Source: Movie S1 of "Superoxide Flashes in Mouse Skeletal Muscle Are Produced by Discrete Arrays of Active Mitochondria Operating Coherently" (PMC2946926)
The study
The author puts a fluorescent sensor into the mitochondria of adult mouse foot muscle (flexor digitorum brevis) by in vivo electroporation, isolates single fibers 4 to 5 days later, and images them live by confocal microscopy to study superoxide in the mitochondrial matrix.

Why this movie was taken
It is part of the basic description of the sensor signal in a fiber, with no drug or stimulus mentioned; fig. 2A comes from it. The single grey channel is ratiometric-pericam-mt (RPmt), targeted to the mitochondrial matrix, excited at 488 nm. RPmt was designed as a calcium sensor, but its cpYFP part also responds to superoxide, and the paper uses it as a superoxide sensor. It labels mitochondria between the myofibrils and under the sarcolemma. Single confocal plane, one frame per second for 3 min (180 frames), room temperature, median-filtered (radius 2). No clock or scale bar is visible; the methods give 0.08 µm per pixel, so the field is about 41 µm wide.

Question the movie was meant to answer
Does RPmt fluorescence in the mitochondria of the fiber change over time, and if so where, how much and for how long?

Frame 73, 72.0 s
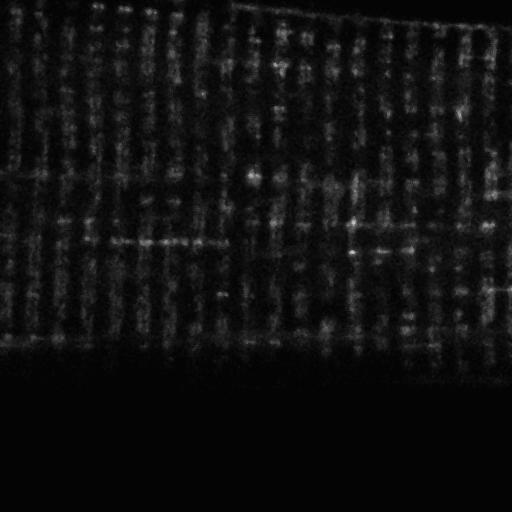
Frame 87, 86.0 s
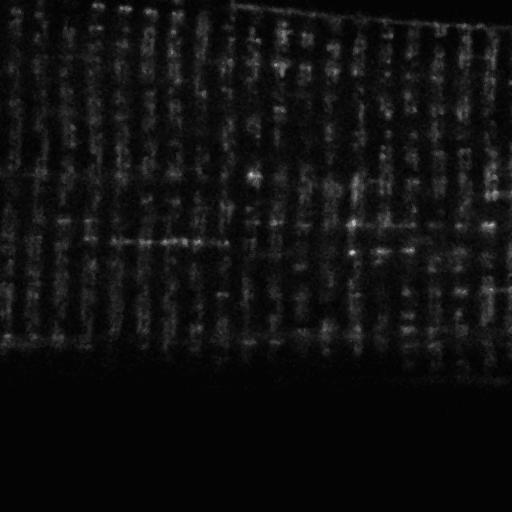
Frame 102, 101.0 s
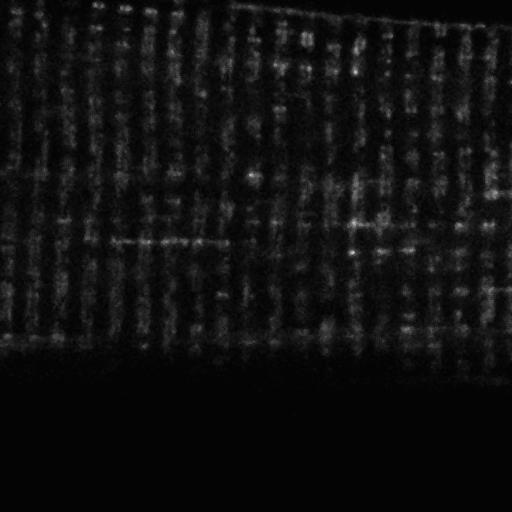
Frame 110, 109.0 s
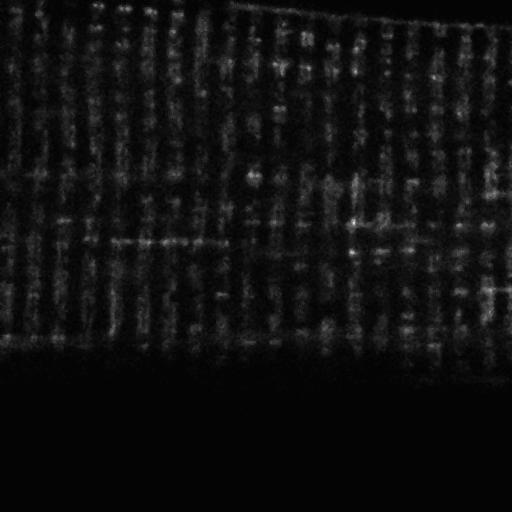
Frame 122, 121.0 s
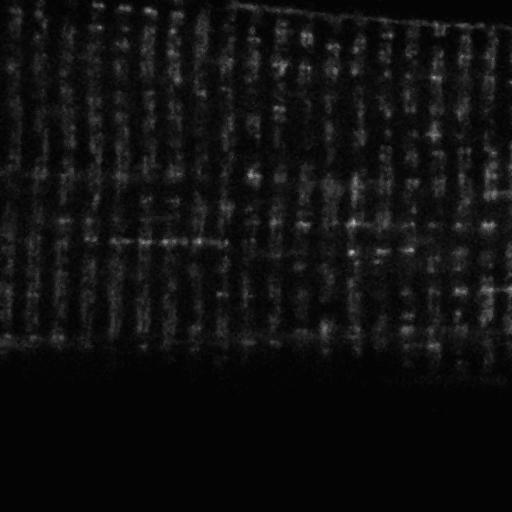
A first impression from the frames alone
Abrupt endings show that the sensor can report a fall within about a second, so slow recoveries elsewhere are probably biological. Seen: the wedge-shaped group drops to its band level within about a second at 78 s, the spot of 142 s falls sharply by 154 s, and the two-lobed group steps down at 95 s. Other groups fade over 10 s or more, or hold plateaus. Inference: because the same sensor in the same fiber can dim this fast, slow sensor recovery becomes a weak explanation for the plateaus, and an active switch-off of the matrix disturbance becomes plausible, such as pore closure or sudden repolarisation. Different species (superoxide, pH, calcium) could still have different sensor off-rates.

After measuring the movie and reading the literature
Some mitochondrial flashes dim abruptly, most fade
In one resting mouse muscle fiber, 6 of 44 mitochondrial sensor flashes lost about half of their remaining brightness within one second while the others faded without such a step; the paper very probably already plots the clearest example.

What this movie cannot give comes first: there is no membrane-potential signal, one frame per second, one 488 nm channel, one fiber and no second movie. The cause of abrupt endings is therefore untested.

What is seen is solid. Most flashes fade over many seconds; in 44 isolated events the median half-decay is 8.5 s. A few drop. The wedge group sags for 13 s and then, between 77 and 78 s, loses 66% of its remaining excess. The spot near the sarcolemma loses 58% at 154 s, and a third unit 59% at 41 s. The two-lobed group at 95 s only steps from one plateau to a lower one. With one rule for all events, 6 of 44 show such a fall, 4 of them robustly; smooth exponential decays with the same noise pass in 2 of 8800 simulations. The lost light has the shape of the flash, and image shift explains 6% or less.

Several results narrow the first reader's wording. The wedge does not return exactly to its earlier level, the spot keeps a slow tail, and one of the six falls over about four frames. The largest single-frame fall coincides in 12 of 15 pixel groups. A different test passed only 3 of 44, and half-decays form a continuous spread, so two classes of ending are not shown.

The inference is sound but conditional. If all flashes report the same species in the same way, a sensor that can dim within about a second does not set the slow decays. The slow residuals leave room for a slow component, or for neighbouring units blurred together, one of which ends. Active switch-off by repolarisation is plausible, because the paper finds depolarisation with 86% of flashes, sometimes square-shaped; closure of the classical pore is disfavoured, as its drugs did nothing here.

The paper is close to this already. Figure 2A shows a trace with a shoulder and a steep fall that fits the wedge flash best in the whole movie (r 0.985), although its label would have to be swapped with its neighbour's. The text fits decays with one exponential. Figures 3 and 8 show gradual flashes in other fibers. Zebrafish muscle flashes have been sorted into short and regular decays (PMC4506073), and pH-probe studies suggest that the probe does not limit recovery.

What is left is small: a count of one-second steps in one adult fiber, and an open question whether flash units switch off in sub-steps. Faster imaging with TMRM and measured off-rates would decide it.

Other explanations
1. Focal or lateral movement: shift explains R2 0.06 or less in 5 of 5 drops tested. One mitochondrion moving in z alone is not directly excluded but unlikely given anchoring. 4%.
2. Codec, filtering or noise: 2 of 8800 simulated passes against 6 of 44; smoothed frames are elsewhere. 3%.
3. One of several superimposed units ends while others continue: fits the partial steps, the second plateau and the residual tails. 45%; a version of fast switch-off.
4. Different species with different off-rates (fast pH or calcium, slow superoxide): not testable in one 488 nm channel. The paper argues against calcium; pH work argues that comparable flashes are alkalinisations. 25% that it undermines the fast/slow comparison.
5. Abrupt events are the tail of one spread and not a separate class: steps exceed what smooth exponentials give, but half-decays are continuous and 4-6 events are too few to show two classes. 60%.

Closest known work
Nearest: PMC2946926 (source, opened): very probably plots the wedge flash with its steep end and reports square-shaped depolarisations; does not comment on abrupt endings.
PMC4506073 (passages opened): zebrafish muscle flashes sorted into short (T50 under 5 s, 'decayed precipitously'), transitory and regular (over 10 s), coexisting. Same: fast and slow decays with a cpYFP sensor in muscle. Differs: T50 of about 3 s, no one-frame steps from a plateau in the passages read.
PMC3981180 (passages opened): SypHer flashes in cultured cells, slow recovery, potential mirrors pH in 96%; weak base delays recovery.
PMC5331265 (passages opened): several pH probes give 7-9 s events; flash and potential decays sometimes differ.
PMC4589561, PMC5387329 (passages opened): mouse muscle flash durations (7.65 s; about 14-18 s). PMC8278022 (passages opened): rapid de- and repolarisation of single mitochondria.
Left as new: the count of one-second partial steps in one adult fiber (6 of 44, 4 robust) and the step between two plateaus. Small.

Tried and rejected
Drift, focal shift, saturation, duplicated and over-smoothed frames as causes. A field-wide step detector: its top hits were sharp peaks near onset, so its count is not used. Exponential-plus-step fits: 24 of 44 favoured a step, too loose to mean abrupt endings, and blind to the 95 s step; replaced by one rule with simulated decays. Two populations of off-times: not shown. A bright fringe beside the wedge, which might have meant movement: its gain (8.2) lies within quiet-time differences (4.7-10.5) and began at about 73 s. All-pixel synchrony: 12 of 15 groups on largest single-frame fall, so not fully strict.

